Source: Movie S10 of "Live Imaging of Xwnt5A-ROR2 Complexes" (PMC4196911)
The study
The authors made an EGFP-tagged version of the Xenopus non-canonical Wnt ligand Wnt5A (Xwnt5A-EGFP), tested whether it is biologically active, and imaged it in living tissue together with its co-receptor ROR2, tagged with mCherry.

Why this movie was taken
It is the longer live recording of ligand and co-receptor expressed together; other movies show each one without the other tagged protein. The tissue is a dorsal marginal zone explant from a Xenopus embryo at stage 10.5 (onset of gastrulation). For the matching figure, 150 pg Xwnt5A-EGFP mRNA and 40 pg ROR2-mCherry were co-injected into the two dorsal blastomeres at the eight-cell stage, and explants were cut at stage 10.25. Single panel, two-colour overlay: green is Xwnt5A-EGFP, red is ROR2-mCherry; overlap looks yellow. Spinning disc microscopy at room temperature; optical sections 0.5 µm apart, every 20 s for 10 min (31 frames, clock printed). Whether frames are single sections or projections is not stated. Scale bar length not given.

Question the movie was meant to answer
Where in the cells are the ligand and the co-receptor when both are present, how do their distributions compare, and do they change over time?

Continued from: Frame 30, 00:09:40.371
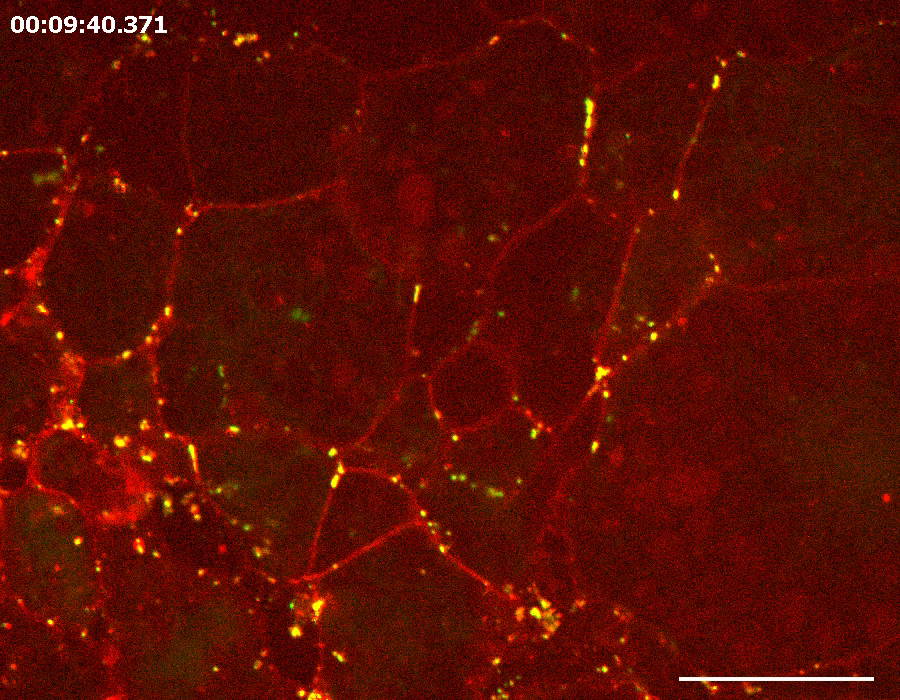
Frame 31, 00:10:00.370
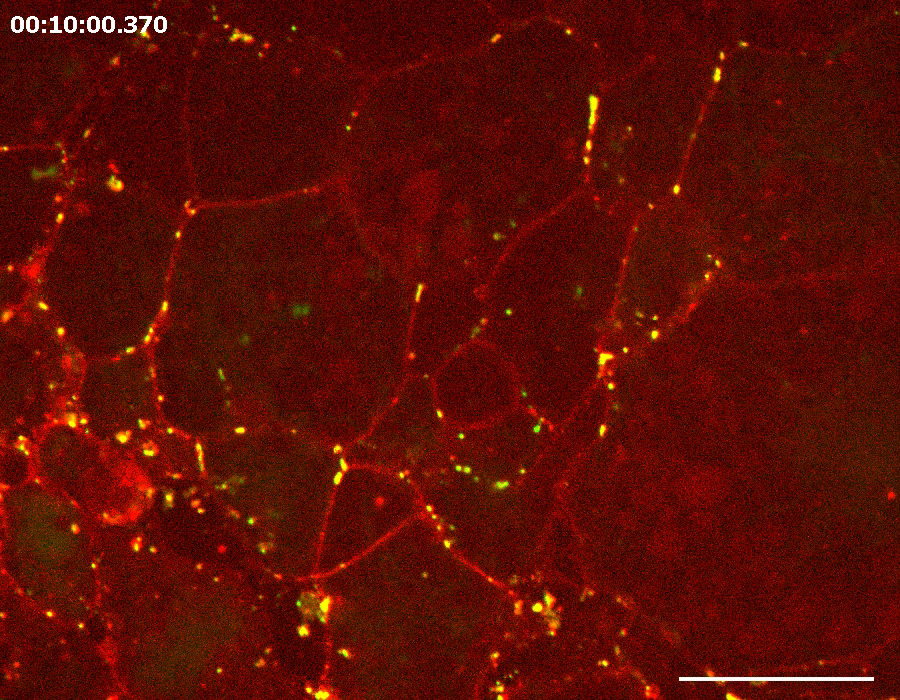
The core ligand-receptor sites last to the end, 600 s: the oblique-border spot, the lower-left pair and the central patch, still a streak with beads below, keep their ROR2 overlap. Across the movie, ROR2 lines contacts broadly and is densest where Xwnt5A sits, while Xwnt5A occupies selected, mostly durable patches plus mobile internal bodies, some with ROR2 and some without. That fits local retention of ligand, though overlap cannot prove ROR2 does the holding.

In the triangular cell, a bright ROR2 body with almost no ligand signal reappears. It is probably the one that came in carrying both proteins at 4:40, back in the section, so its ligand signal has stayed low while its receptor signal recovered. A ROR2-only body can thus be a former mixed one.

The wedge tip and the mixed spot below it rise faster than the round cell's left side, which barely moves, so local deformation continues. The oblique link to the round cell remains, now dipping more, so its new course was not a one-frame flicker.

Puncta at the round cell's lower corners look more ligand-rich as its outline rounds and softens, probably a changed section rather than receptor loss. The ligand-rich spots below it brighten again, so their dimming was not loss. A faint Xwnt5A-only body reappears in the large left cell, probably from another depth.

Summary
In this dorsal marginal zone tissue, ROR2-mCherry coats cell-cell contacts broadly while Xwnt5A-EGFP gathers at selected sites along them, and ROR2 is itself concentrated at those sites, about twofold on most contacts measured at 3:40. Three core sites, the central-border patch, the oblique-border spot and the lower-left pair, last from 00:00 to 10:00 even as the explant drifts and its cells deform unequally. The central patch changes internally between streak and beads. Not every site lasts: the rod beside the lower-left pair loses its ligand between 6:00 and 7:20, and its ROR2 patch fades by 7:40. Many other fades and returns are probably changes in depth. Inside the large left cell, Xwnt5A-only bodies separate (1:20-2:40), advance toward a contact (3:40) and turn back (4:40), which suggests bidirectional transport. In the triangular cell, a body carrying both proteins appears beside a contact (4:40), moves inward, and then loses its Xwnt5A signal (8:00-9:00) while its ROR2 signal stays level. This is probable joint uptake. Secretion was not seen. The ligand thus appears locally retained at contacts, while separate internal pools move.

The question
The movie mostly answers it. ROR2 lines contacts nearly continuously; Xwnt5A is punctate and covers only part of it, but where it sits ROR2 is brighter. Mixed, ligand-only and receptor-only bodies also occur inside cells. The shared sites mostly persist for ten minutes, while internal bodies move. Overlap does not clearly grow: the share of ligand spots with ROR2 rises from 70% to 80% in the first 20 s, when early drift offset the two signals, then stays at about 75-90%. The single-protein movies help. In the ROR2-only movie the receptor coat is generally smoother, and in the Xwnt5A movie without tagged ROR2 the ligand still forms puncta and streaks that last ten minutes. Ligand clusters therefore do not need added ROR2, whereas ROR2 clustering accompanies ligand. This fits reports that Wnt5a recruits Ror2 into Wnt-positive clusters in this tissue and that receptor complexes are then internalised (PMC6821757). The comparison is between different explants, and overlap alone does not show binding.

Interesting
1. Some ROR2-lined contacts carry almost no Xwnt5A, such as the triangular cell's base (6:40). ROR2 alone may not suffice for ligand capture; matrix clusters might matter, as glypican-borne heparan sulfate does for Wnt8 in Xenopus (PMC5719454). The pattern is fairly certain, its cause is not. Test: separate source and receiver cells, then deplete glypicans 4 and 5 or express ROR2 lacking its ligand-binding domain.

2. The body that enters the triangular cell keeps ROR2 but loses ligand signal. The ligand may be separated or degraded, or acid may quench EGFP while mCherry survives (compare PMC6961211). Other ROR2-only bodies could then be acidic compartments that still hold ligand. I am moderately confident of uptake, less so of the cause. Test: pH-resistant tag on Xwnt5A, bafilomycin, endosome markers and volumetric imaging.

3. The central patch alternates between streak and beads without dispersing. It could be a stable assembly with mobile parts, or a tilting contact. Persistence is well supported; remodelling is only moderately so. Test: fast volumetric imaging with a membrane marker, plus photobleaching to measure exchange.

4. Xwnt5A-only bodies reverse direction and show little ROR2. They may be secretory carriers, or endosomes holding ligand internalised without this receptor. Test: Rab and Golgi markers, microtubule depolymerisation, and receiver cells expressing no ligand.

